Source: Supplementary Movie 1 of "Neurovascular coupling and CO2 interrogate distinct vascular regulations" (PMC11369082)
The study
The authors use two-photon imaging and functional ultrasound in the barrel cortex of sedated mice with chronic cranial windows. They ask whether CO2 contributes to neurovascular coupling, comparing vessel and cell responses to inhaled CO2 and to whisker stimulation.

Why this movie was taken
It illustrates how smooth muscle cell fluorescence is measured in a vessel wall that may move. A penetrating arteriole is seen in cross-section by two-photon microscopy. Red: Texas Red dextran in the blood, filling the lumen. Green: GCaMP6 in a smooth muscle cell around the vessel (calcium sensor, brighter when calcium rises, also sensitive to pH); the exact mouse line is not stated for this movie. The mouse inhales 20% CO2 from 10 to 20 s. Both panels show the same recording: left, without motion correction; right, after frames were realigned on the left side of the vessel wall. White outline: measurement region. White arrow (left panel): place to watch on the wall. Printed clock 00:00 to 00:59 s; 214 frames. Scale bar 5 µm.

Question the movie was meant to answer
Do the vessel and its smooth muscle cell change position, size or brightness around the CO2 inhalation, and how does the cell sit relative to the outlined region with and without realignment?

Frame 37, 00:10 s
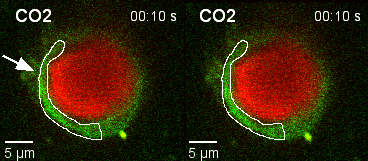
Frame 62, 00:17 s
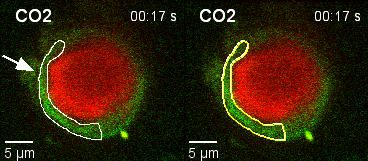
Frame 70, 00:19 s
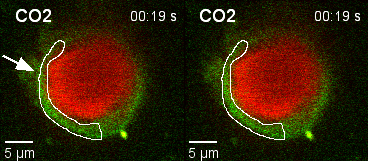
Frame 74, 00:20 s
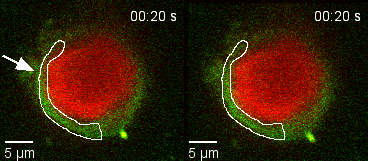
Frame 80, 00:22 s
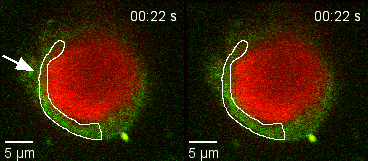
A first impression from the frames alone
Muscle GCaMP6 dims about 5 s before the arteriole begins to widen. Seen: the signal inside the outline falls by about 9% at 12-14 s in both panels, with the muscle still in place and the lumen still 16.1-16.2 µm. Widening starts only at about 17.5-18 s. Wall stretch and plasma overlap cannot explain this first drop, because neither has begun. Known: GCaMP is quenched by acid, and contractile lag in brain arterioles is usually short. Inference: the early part may report CO2 acidifying the muscle cytosol rather than lower calcium. Alternatively, calcium may fall early but not enough to release tone.

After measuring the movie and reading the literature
Muscle signal dims before the artery widens
In this one recording of a mouse breathing CO2, the calcium sensor in an arteriole's muscle dims a few seconds before the vessel widens; the source paper already reports this order across six vessels and attributes it mainly to acid dimming the sensor.

What cannot be tested comes first. Whether acid or calcium dims the muscle needs a pH sensor, or a calcium-insensitive protein, in the same cell, and neither other movie carries a cell sensor. The cause is therefore inferred. What is seen is an order of events in one vessel, one cell and one CO2 exposure.

The order is real. Green in the measured crescent falls about 9% at 12.6-14.6 s. The lumen stays near 17.3 µm and begins to widen at 16.1-16.5 s. Lumen brightness, background and bright-spot brightness are steady, and the muscle's centroid moves about 0.1 µm or less, so bleaching, plasma overlap and stretch do not explain the first drop. The stated 5 s lag is soft: frames average about 2 s, and dimming onset is bounded only between 8 and 12.7 s.

Several measurements weaken a specific link to CO2 in this trial. Only one of four arcs of the outline falls more than it later does spontaneously, although the whole outline does, clearly only in the realigned panel. Two lower arcs were fading before CO2. None of three right-wall sectors clearly dims. The signal partly recovers at 15-16 s. Without CO2, green falls 6-9% at 40-42 s before a small widening, and late in the movie green runs opposite to diameter with a lead of about 1.7 s. The widening at 2-6 s had no such fall. An inverse relation of muscle calcium and diameter in spontaneous vasomotion is known (PMC8294852).

The paper supplies the repeats that one trial cannot. Figure 3b averages six vessels from five mice: muscle fluorescence falls 3.3 ± 0.7 s after CO2 and 2-3 s before dilation. Endothelium, astrocyte endfeet and neuropil also fall, and plasma pH drops by 0.15 from about 2 s. The authors draw the same acid inference, make the same contrast with the short lag of neurovascular coupling, and tell reviewers that a real calcium fall is not excluded. In Movie 3 an unratioed plasma pH dye brightens before widening.

I conclude that the observation is confirmed in 1 of 1 exposure, and the acid reading is plausible but untested here: about 0.65 for the paper's average, 0.45 for this particular dip, with spontaneous calcium change the main rival at 0.3. All five main figures and the supplementary text were checked. The finding is already reported, plotted and discussed in the source paper, and nothing of substance remains as new.

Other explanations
Spontaneous calcium fluctuation coinciding with CO2, about 0.3 for this dip. For: inverse lead of about 1.7 s without CO2 (one segment, smoothed data), 40-42 s fall, patchiness; PMC8294852 reports muscle calcium inversely correlated with diameter in vasomotion, n = 13. Against: whole-outline drop is the largest in the realigned panel; the paper's 6-vessel average shows it. The widening at 2-6 s had no preceding fall.

CO2-evoked calcium fall with slow relaxation, about 0.15. For: right direction, not excluded by the authors. Against: cited lag under 400 ms; similar falls in other cell types.

Small wall or focus movement, about 0.1. For: spot slides, lower arcs fade before CO2. Against: centroid and lumen nearly still, spot brightness steady, left arcs (140-240 degrees) fall 7-10.5% from 9-11.5 s.

Bleaching, laser or display scaling, under 0.03: lumen and background flat, green rebounds to about 120 at 32 s.

Plasma overlap: red in the outline is flat at 12-14 s, so not the first dip. The later fall is mixed: the paper's Supplementary Fig. 3 legend says even pH-insensitive AF488 dims in phase with dilation through optical effects.

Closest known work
Nearest, opened: PMC11369082 (source). Same order and same acid inference, averaged over 6 vessels. Differs only in that its mean lag is 2-4 s and this trial's point estimate is 5-6 s, within loose error. Nothing of substance is left as new.
PMC8294852 (opened): GCaMP6s in cortical muscle cells is inversely correlated with diameter in spontaneous vasomotion (n = 13). Same: muscle calcium signal and diameter in opposition. Differs: no CO2 in the passages read. It covers the spontaneous part of my rival.
PMC3586699 (passages opened): pH titration methods for calcium indicators in vitro; not vessels or CO2.
PMC3656859 (opened, searched words not found; abstract only): extracellular pH and intracellular pH in rat aortic muscle; no GCaMP.
PMC10849963 (not opened, abstract): neural dilation of arteriolar muscle; not CO2.

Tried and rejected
Inverting the 7-frame mean failed (matrix singular); ramps passed through the same filter were fitted instead. Laser, bleaching and display causes rejected. Plasma overlap rejected for the first dip only. Movie 3's fitted dye onset (9.3-10 s, at or before CO2) cannot be literal: its frames are smoothed and its dye is not ratioed. My earlier count of "about 4 SD" used photon noise only; against the vessel's own slow fluctuations the dip is less exceptional.

